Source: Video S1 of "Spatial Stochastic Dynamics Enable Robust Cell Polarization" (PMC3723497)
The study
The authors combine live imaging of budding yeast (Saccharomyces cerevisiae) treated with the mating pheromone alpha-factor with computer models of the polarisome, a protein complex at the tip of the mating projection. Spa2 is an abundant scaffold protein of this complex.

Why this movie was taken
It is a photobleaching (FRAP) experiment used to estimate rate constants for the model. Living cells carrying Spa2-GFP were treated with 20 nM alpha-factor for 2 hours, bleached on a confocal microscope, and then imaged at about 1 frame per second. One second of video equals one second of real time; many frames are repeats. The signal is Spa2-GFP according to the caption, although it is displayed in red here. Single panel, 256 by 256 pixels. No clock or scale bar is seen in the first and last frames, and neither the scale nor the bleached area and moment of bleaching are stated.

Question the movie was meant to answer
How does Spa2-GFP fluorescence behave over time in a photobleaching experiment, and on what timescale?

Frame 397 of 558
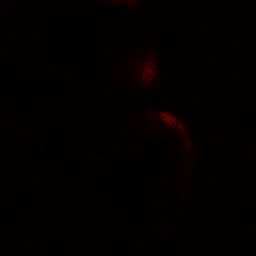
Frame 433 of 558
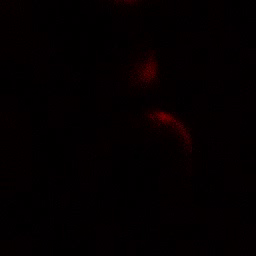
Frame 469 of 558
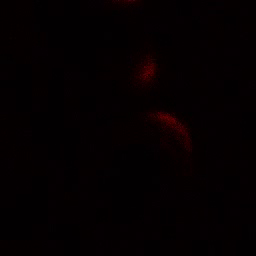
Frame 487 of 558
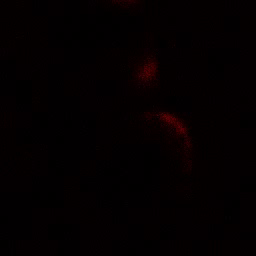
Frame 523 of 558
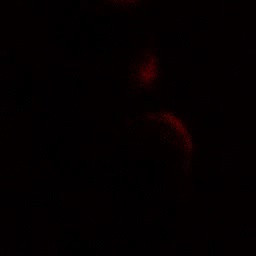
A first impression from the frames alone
The recovering polarisome moves along the cortex, overshoots its pre-bleach level at the upper end, then returns. Frames: from about 397 to 465 the densest Spa2-GFP lies nearer the upper end than in frame 1. Around frame 433 cortex that was weak before the bleach is clearly brighter than it was then, and by 512-527 the peak is back at or just past its old place. The cell edge does not visibly move. Knowledge: mobile polarity sites are known in mating yeast, and FRAP of a fixed docking zone cannot exceed its local starting level. Inference: docking sites moved during the recovery. If part of the pool is dark, true Spa2 density at the new place would be even higher than it looks. A recovery curve from a fixed region would then mix turnover with movement, biasing the rate constants the movie was made to supply. A rocking tilt or focus change remains possible.

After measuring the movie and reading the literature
Yeast polarity spot shifts sideways within seconds
In one bleached yeast cell, the brightest part of the refilling Spa2 cap shifted along the cell edge, made a once-dim stretch about twice as bright as before bleaching, and returned within about ten seconds.

Spa2 is a scaffold at the tip of the yeast mating projection. Here it is bleached once and refills at about one image per second. There is one bleached cell and 31 distinct images, so the claim is one excursion in one of one cell.

What would decide the cause is missing: no membrane marker, depth stack, Cdc42 or actin marker, or unbleached series at this speed. Sliding, exchange, depth motion and tilt cannot be fully separated.

What is seen is clear. On a fixed cortical arc the peak lies at 66-73 pixels in images 9-18, reaches 58-60 in images 20-24, and is back at 68-75 by images 28-30. The half-maximum centroid moves from 77.5 to 62.9 and returns, with pixel noise below 1. An upper stretch becomes 2.2 times brighter than before bleaching, 2.0 times after dividing by an unbleached neighbour, and 1.4 times in a strip less exposed to a codec edge.

It is not clearly a sliding patch. The old peak fades over images 10-20, mostly before the upper stretch grows. The authors' Spa2 turnover (half-recovery 2.2 s) would allow fading and regrowth next door, which is my preferred reading. Several measurements weaken it: total crescent signal rises by half during the event, correlates with the neighbour (0.52), the edge moves in by up to 1.3 pixels, and the neighbour shifts by one pixel. Depth motion or tilt therefore keeps about 28%.

The source paper already names such motion 'searching', over minutes. Video S7 wanders by about 20 degrees over 300 s, but never by more than 8.5 degrees in 10 s, against about 23 degrees in 6 s here. A later paper calls the wild-type polarisome relatively static. So fast jumps may be rare. The simulated FRAP movie has a near-fixed peak.

Fig S3's average Spa2 curve has late troughs at about the times of the two pulses. The correlation with this cell is 0.40-0.69, and some regions fit better four images out of step, so this is a hint only. Main Fig 3 was not available as an image; its caption describes the Bni1 curve.

The first reader's rate-constant bias is neither shown nor excluded. Old-peak regions give 1.5-2.2 s, near the published value, but wider or peak-following measures give 3.7-9.4 s.

What remains new is a second-scale example of a known behaviour, in one cell, worth a fast 3D check.

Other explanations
1. Patch moving in depth, or tip tilt or focus change altering which part of the cap is in the slice (about 28%). For: crescent total dips then rises by half; correlation 0.52 with neighbour; edge up to 1.3 px in; neighbour shifts about 1 px at image 22. Against: neighbour intensity changes only about 10-20% and its shift does not reverse while the peak does. Not excluded. True 3D wandering of the patch would still be movement.
2. Bleaching or recovery provoked the shift (about 7%). It comes about 18 s after the bleach and S7 wanders unbleached, but more slowly; no matched control.
3. Uniform laser fluctuation (about 2%). Old peak at 0.45-0.50 while the upper stretch reached 1.68-2.18.
4. Codec artefact as whole explanation (about 3%). May inflate 2.2x; does not explain 1.43x or the peak shift.
5. Shot noise: rejected, +/-0.2-0.8 px against 8-15 px.

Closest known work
NEAREST: PMC3723497 (source, opened): Spa2-GFP, same pheromone dose; searching in one projection over minutes. New here only: one second-scale excursion with local overshoot, in the FRAP movie.
PMC9027094 (opened, passages): Spa2-marked mobile polarity sites tracked in 3D in Ste5-CTM-induced mating cells, times in minutes; no FRAP.
PMC8824340 (opened, passages): 10-s imaging, Pea2-GFP; calls the wild-type polarisome relatively static and mutants mobile; this speaks against frequent large jumps.
PMC10569529 (opened, passages): simulated polarity-site relocation with erratic assembly-disassembly, stored every 10 s; Cdc42 model, not Spa2 in vivo.
PMC3543483 (Dyer 2013, actin-driven wandering): tried, not available; title from a check only.
PMC8315557: abstract only, not opened.

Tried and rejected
Integer-median background gave spurious common swings; replaced by a mean over empty areas. RATE BIAS, neither shown nor excluded: fixed regions over the old peak give half-times 1.5-2.2 s with all images or images 1-17, close to the published 2.2 s. But other choices disagree: s=50-90 gives 3.7 s, the whole arc 9.4 s, peak-following 7.9 s, the upper stretch 23 s (4.4 s for images 1-17), and images 1-11 only give 8.5 s to hundreds of seconds, ill-constrained. Images 1-17 also include the fading from image 10, so they are not free of it. Region choice therefore matters in this one cell; whether movement is the reason is untested. Fig S3 match: suggestive only. S6: wrong channel, discarded.

